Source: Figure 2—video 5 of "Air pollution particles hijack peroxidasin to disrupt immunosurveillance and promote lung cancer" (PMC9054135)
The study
The authors expose mice to fine particulate matter through the trachea, either air-pollution particles under 1 µm (PM1) or tobacco smoke particles, and study lung matrix, T cell movement and lung tumours.

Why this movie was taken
It is one of a set pairing PBS-treated with collagenase D-treated slices. This file is captioned as a slice from a PM1-exposed mouse, pretreated with collagenase D, a collagen-digesting enzyme (methods: 50 µg/mL, 5 min). Slices are 50 µm frozen lung sections. Jurkat T cells (a human T cell line), pre-stained with Calcein-AM (green), were added at one side and incubated for 1 h; the chemokine IP-10 was then added on the other side. Collagen IV is red. Single panel, confocal. The methods give one image every 3 min for 1 h, but the file has about 54 distinct frames, so the interval here is uncertain. No clock, scale bar or label is visible, so the condition rests on the file name and caption.

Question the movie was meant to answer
How, if at all, do the T cells move on this slice, and where are they relative to collagen IV?

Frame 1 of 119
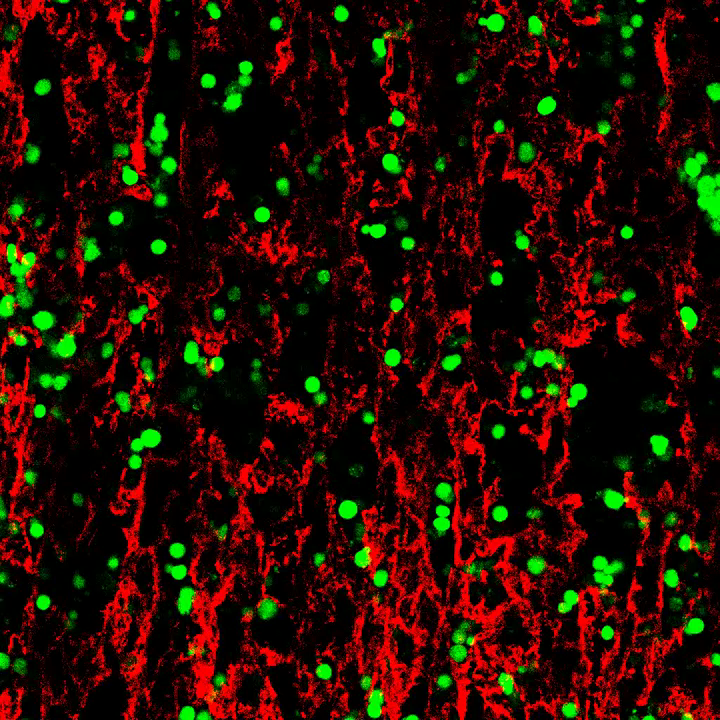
The living part of this system is the Jurkat T cells; the frozen lung section supplies matrix but can no longer remodel it or respond. Collagen IV normally forms the basement-membrane mesh beneath alveolar epithelium and around capillaries, and here it outlines strands and ragged walls separated by unlabelled spaces, probably airspaces or small vessels. T cells generally follow IP-10 (CXCL10) through the receptor CXCR3, polarising their actin and squeezing through or along matrix. Dense or cross-linked collagen can hold them back, so pretreating this PM1-exposed slice with collagenase D asks whether loosening the matrix lets them move toward the chemokine.

At the start, T cells are already scattered across the whole field, singly and in small clusters, with no sharp front. Their bright calcein indicates intact membranes and active esterases when loaded. Most are round, without an obvious leading edge or tail, so they do not yet look polarised. Many sit in collagen IV-poor spaces, others against the strands, where a few signals overlap; dimmer cells probably lie at other depths. Collagen IV remains extensive though patchy, so digestion was not complete, but without the PBS-treated slice its extent cannot be judged. One frame cannot show movement or the direction of the IP-10 source.

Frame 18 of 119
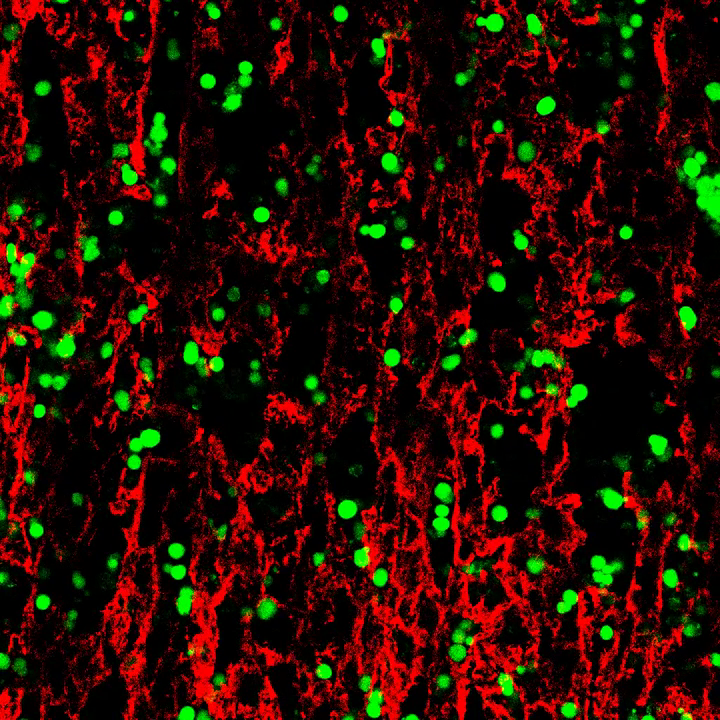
Most T cells are holding position, so the population shows no collective migration toward one side of the slice. They keep the same neighbours and rounded outlines, still without clear polarity, perhaps because the IP-10 gradient is only just forming or because few of these cells carry its receptor: one control Jurkat line had CXCR3 on only about 2% of cells and did not migrate to IP-10 [PMC514893].

Two bright cells instead disappear abruptly. One near the lower right edge loses most of its calcein by frame 6 but leaves a dim, mottled outline in place, as expected if its membrane failed and the dye leaked out. Another, alone in an open space in the upper left, is bright at frame 12 and gone without trace at frame 18, which fits detachment or death equally well.

Other changes are gradual. A cell beside a thin collagen IV strand fades over several frames, while a calcein-bright cell emerges against another strand where there was only faint signal. In a nearby open space, the visible outline of one cell nearly doubles in area. Cells settling through the thin optical section, or a slight focus shift across cells at different depths, would explain such gains and losses; active crawling is not shown.

The collagen IV network keeps its pattern, so no further digestion is visible.

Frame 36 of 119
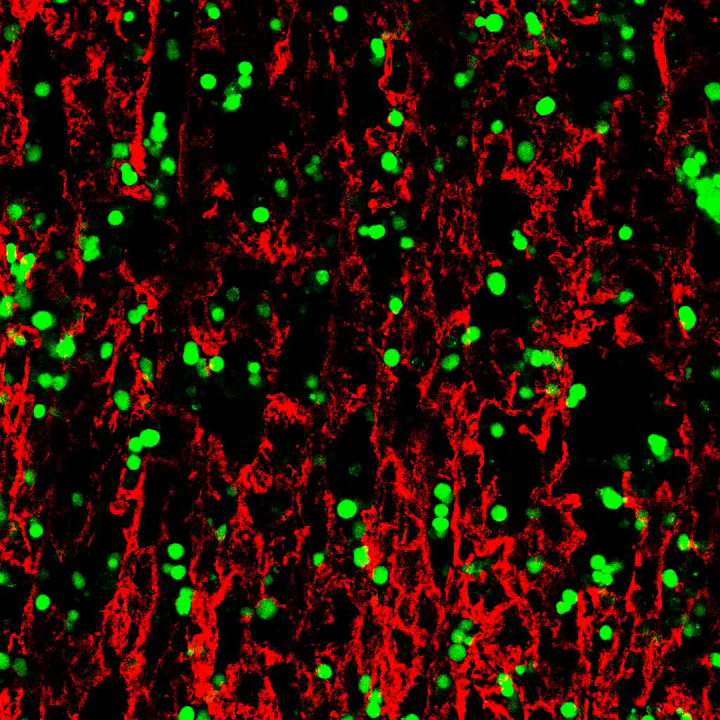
Most T cells still make no sideways headway. They stay round and keep the same neighbours and the same places beside collagen IV or in the open spaces, so there is still no sign of directed migration toward IP-10.

One cell is lost suddenly: near the upper right edge, the top member of a short column in a collagen IV-poor space is bright until frame 23 and absent from frame 24, while the cell just below it stays. Leaving no outline, it may have detached or sunk rather than simply leaked dye.

The other changes are local and gradual. In the middle of the slice, one T cell in a collagen IV-poor space fades steadily, while a nearby pair brightens. Beside a collagen IV strand, one cell brightens and shifts slightly as its neighbour dims. Such opposite changes argue against uniform bleaching. They fit cells shifting individually in depth, but also a slow focus shift across cells lying at different depths, so they are not evidence of crawling.

The collagen IV pattern is unchanged. Because cells in open spaces are as stationary as those touching strands, collagen IV in this plane is probably not the only thing limiting movement; weak chemokine sensing or poor traction are possible reasons.

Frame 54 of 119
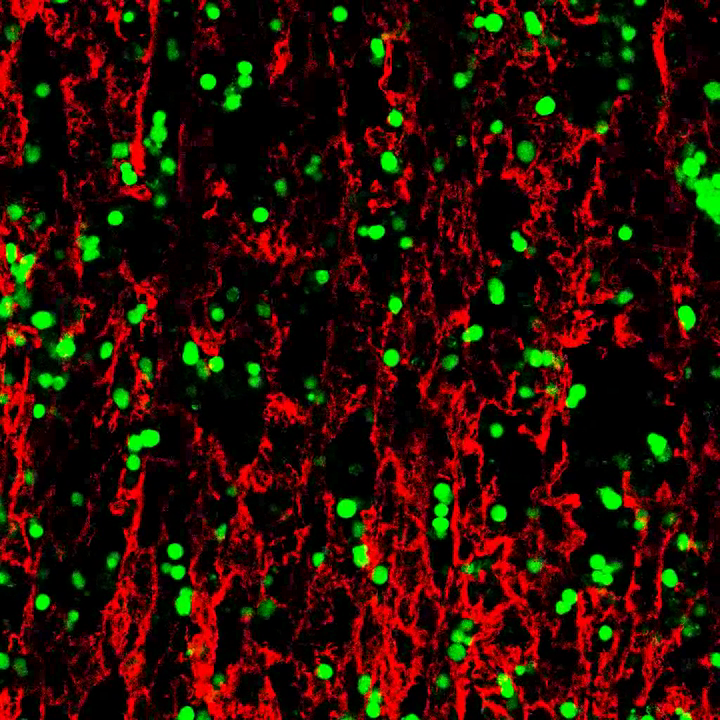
One body of calcein signal in a collagen IV-poor space now changes shape, while the population still shows no directed migration. Already oval and more than twice its initial outline area at frame 36, it becomes a longer, narrower, two-lobed body at frame 48 and keeps that form, with no further gain in area. Its neighbours and the adjacent matrix stay put, so the change belongs to this body. Two touching cells rearranging fits best, the second probably having come into the plane beside the first: polarising, squeezing or dividing would not by themselves more than double the visible area, though a cell moving in depth could add some. With no clear tail and a shift of only about half a cell's width, it is not evidence of chemotaxis.

Elsewhere, a T cell in the lower left fades markedly without moving sideways, probably through a change in depth or calcein loss. A cell touching a collagen IV strand in the middle keeps shifting slightly along and away from its edge. The collagen IV network remains unchanged. The cells can therefore still make small individual adjustments, but these do not add up to movement toward IP-10.

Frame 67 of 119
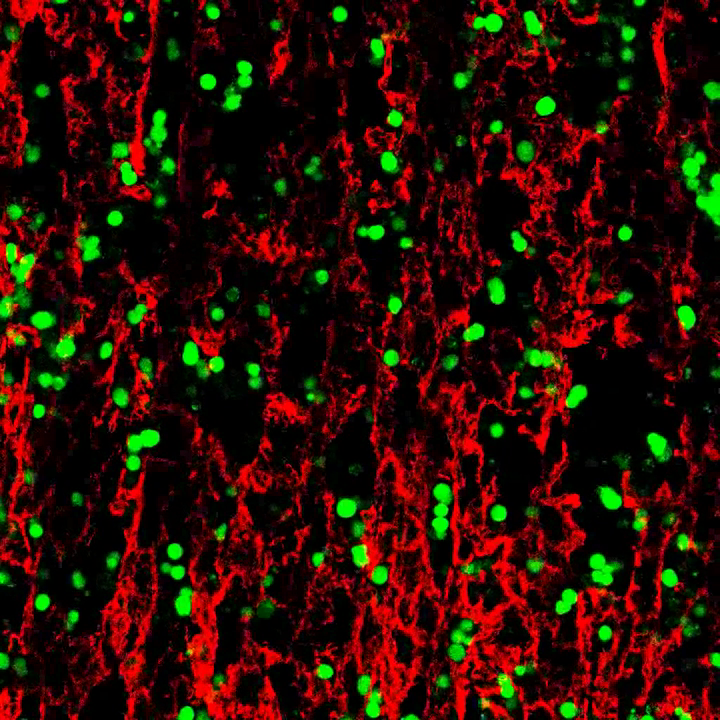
One T cell abruptly loses its calcein signal while the rest of the population stays put. This bright, round cell sits in a collagen IV-poor space just above a patch of collagen IV, left of centre. It is intact at frame 56, but by frame 61 only a faint trace remains, and that fades further. Its neighbours and the matrix beside it are unchanged, so this is not a focus change across the slice. Sudden membrane failure would release calcein this quickly and could leave a dim remnant, though the cell may instead have detached or dropped out of the optical plane. No matching cell appears nearby, which makes sideways crawling unlikely.

At the right edge, a gap opens in the dense T cell cluster around frame 66 because dimmer cells between the bright ones fade from view; the bright cells stay in place and none moves outward. Elongated and two-lobed cells in the open spaces keep their forms, with no visible separation or travel. Collagen IV remains stable, and there is still no directed migration toward IP-10.

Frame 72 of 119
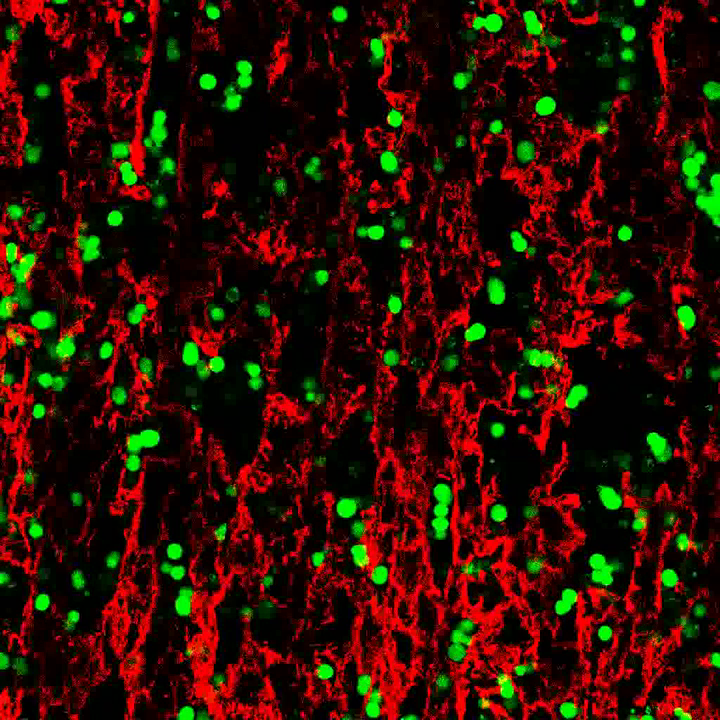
The T cells remain essentially parked, and the main changes are losses of calcein signal in single cells. Near the upper edge, a round cell that has slowly dimmed since the start is still visible beside a collagen IV strand at frame 67 but absent at frame 72, with no remnant and no new cell alongside. It probably detached, sank or died after a slow leak.

Two others dim but keep their places. One against a thin collagen IV strand near the middle of the slice loses about a fifth of its brightness; another, between strands toward the left side, loses about half. Their bright neighbours do not dim with them, so a slight move out of the optical plane or dye leakage fits better than general bleaching. Both keep a cell-sized outline, so complete membrane failure is not shown.

The two-lobed and elongated cells in the open spaces neither separate nor advance, and the cluster at the right edge sends no cells outward. Collagen IV strands keep their courses; their coarser, more broken texture comes with blocky image compression, so it is not evidence of digestion, and the faintest cells' fading is equally unreliable. T cells touching collagen IV and those away from it still show no directed movement toward IP-10.

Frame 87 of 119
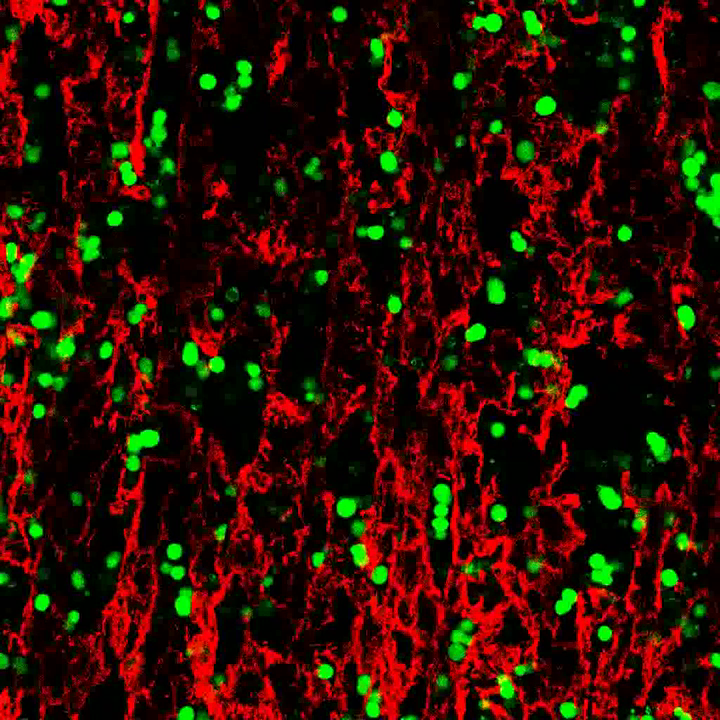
One T cell loses almost all its calcein signal, while the rest of the population stays parked. It sits against a thin collagen IV strand near the middle of the slice and is the cell that had partly dimmed by frame 72. It is still clear at frame 75, has dropped to a faint, cell-sized trace by frame 79, and does not recover. Nearby cells and the strand are unchanged, and no new cell appears beside it, so neither bleaching across the slice nor sideways crawling explains the loss. Partial dimming, a quick drop and a lasting faint outline fit a leaky membrane finally failing; sinking out of the optical plane remains possible.

The cell between strands toward the left side, half dimmed by frame 72, also continues down to a faint outline by frame 78. Two cells thus go from partial to near-complete dye loss at about the same time, although nothing shows a shared cause.

The other T cells keep their positions and shapes, whether touching collagen IV or in open spaces, and the collagen IV network is stable. The population still shows no response to IP-10 that amounts to migration.

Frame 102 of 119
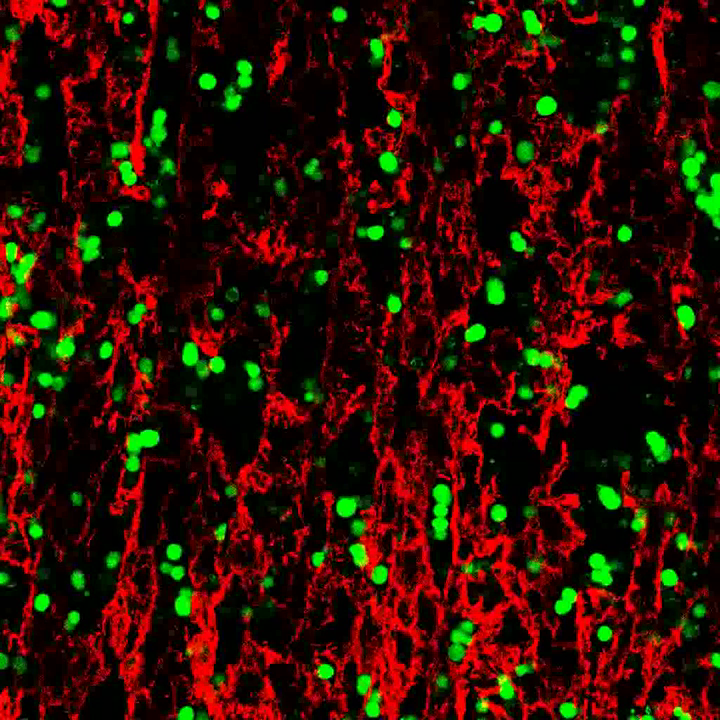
The T cells barely change over this interval: they neither travel nor repolarise, whether pressed against collagen IV or in the open spaces. The elongated and two-lobed cells beside the open spaces on the right keep their forms, without extending a front, retracting a rear or separating. This makes active squeezing or ongoing division less likely for them; stable doublets or passively deformed cells fit better. The one clear gain is a cell near the lower edge that brightens within dense collagen IV, probably coming into the optical plane.

No further cell abruptly loses calcein, and those lost earlier do not return. Most cells therefore still have intact membranes, so widespread lysis does not explain their immobility, although holding dye does not prove they can crawl. In fresh human lung tumour slices, resident T cells averaged about 3 µm/min in the stroma [PMC4600956], so even slower crawling should show if images are 3 min apart, as the methods state. Weak CXCR3 signalling is a plausible reason: control Jurkat cells in one study were almost all CXCR3-negative and did not migrate to IP-10 [PMC514893]. A shallow IP-10 gradient or poor traction remain possible. Collagen IV is also unchanged.

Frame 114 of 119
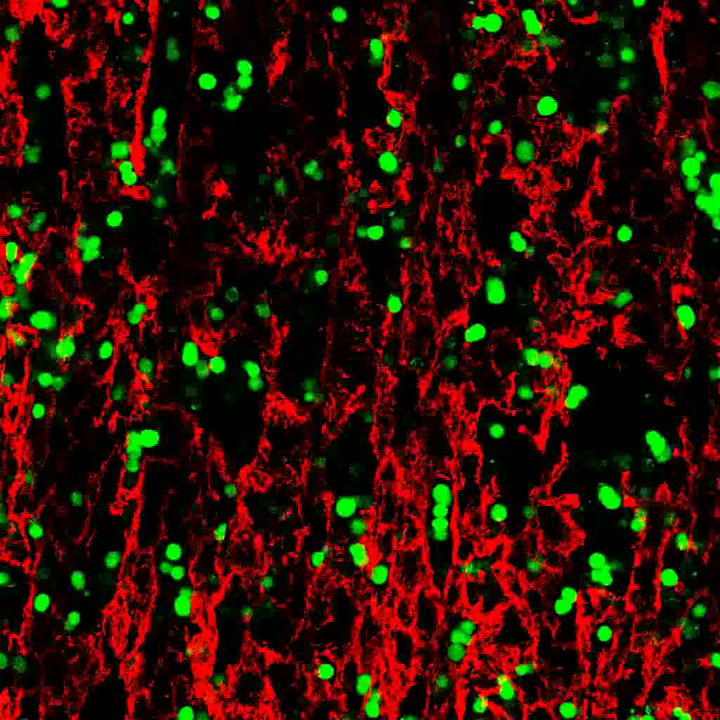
One T cell drops out of view and another partly fades, while the rest of the population stays parked. The first, now the uppermost of a short column of cells in a collagen IV-poor space near the upper right, had slowly grown brighter and wider since the start, as if rising into the optical plane or swelling. It is still bright at frame 110 but gone by frame 114. Its neighbours remain in place and no new cell appears alongside, so sideways crawling is unlikely. Membrane failure with calcein release, or loss from the optical plane by detaching or sinking, would fit.

Over the same step, the lowest cell of a small cluster beside a collagen IV strand, left of centre, dims by about a quarter, while signal filling the gap between it and its partners brightens. That gap has been filling gradually, so another cell is probably coming into the plane there as the lowest one shifts in depth or leaks dye.

The quiet of the previous interval was therefore only a pause in these scattered, cell-by-cell losses.

The collagen IV network is unchanged, and no T cells advance along or between its strands. Late in the recording, there is still no visible directed migration toward IP-10.

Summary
Calcein-loaded Jurkat T cells are the only living part of this system; the frozen lung section supplies a fixed matrix. An IP-10 gradient sensed through CXCR3 would normally polarise T cells and draw them along or through matrix, which collagenase D is meant to loosen. At frame 1 the cells are already spread across the field, mostly round. From frame 1 to 114 they keep the same neighbours and make almost no headway. The file holds 20 distinct images, each shown for about six frames, which matches the stated one image every 3 min for 1 h; frames 1 to 114 then span about 57 min.

The changes are small and cell by cell. Early on, some cells fade while others brighten or emerge, through individual shifts in depth or a slight focus shift across cells at different depths. One body in an open space enlarges, then becomes two-lobed at frame 48 and stays so. Seven cells of roughly 170 lose most or all signal within one image step, at frames 6, 18, 24, 60, 72, 78 and 114, through membrane failure or loss from the optical plane. Collagen IV remains extensive, with no visible further digestion.

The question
The T cells show no visible collective or directed migration. With the slight drift of the whole slice removed, the median net displacement of 139 cells followed throughout is about one-eighth of a cell diameter, with no preferred direction. Cells near collagen IV and cells in collagen IV-poor spaces are similarly stationary. The clearest mover, a cell or pair that emerges on a strand by frame 18, edges about one cell diameter along and away from it, mostly by frame 72.

The movie answers the question partly. It shows clearly where most cells sit in this plane and that they barely travel. It cannot show whether they entered during the earlier incubation or settled from above, or how far they moved in depth. In the PBS-treated partner movie (video 4), the cells that stay visible are also parked, so live tracks do not show that collagenase frees the cells to crawl. With one field each, cell entry before recording cannot be compared fairly. The IP-10 direction is unknown.

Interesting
1. T cells in collagen IV-poor spaces are as immobile as those on strands. Weak chemokine sensing is a strong candidate: in one study, control Jurkat cells were about 2% CXCR3-positive and did not migrate to IP-10, but nearly all carried CXCR4 and responded to CXCL12 [PMC514893]. Poor traction or unlabelled matrix such as collagen I are alternatives. The observation is strong, the cause uncertain. Measure CXCR3 by flow cytometry, try CXCR3-expressing Jurkat cells or CXCL12, and image fibrillar collagen.

2. Single T cells lose calcein abruptly while their neighbours stay bright, in two ways. Some leave a dim outline or remnant (frames 6, 60 and 78), as a failed membrane might; others leave almost nothing (frames 18, 24, 72 and 114), which fits detachment or sinking at least as well. I am confident of the losses, but not of their causes. A membrane-impermeant DNA dye with z-stacks would separate death from sinking; cells on plain glass would test whether the slice contributes.

3. One body in an open space more than doubles its visible area by frame 30, becomes two-lobed at frame 48, then neither separates nor travels through frame 114. The added area favours a second cell coming into the plane beside the first, over stalled division or deformation of one cell. DNA and membrane labels with z-stacks would distinguish these.

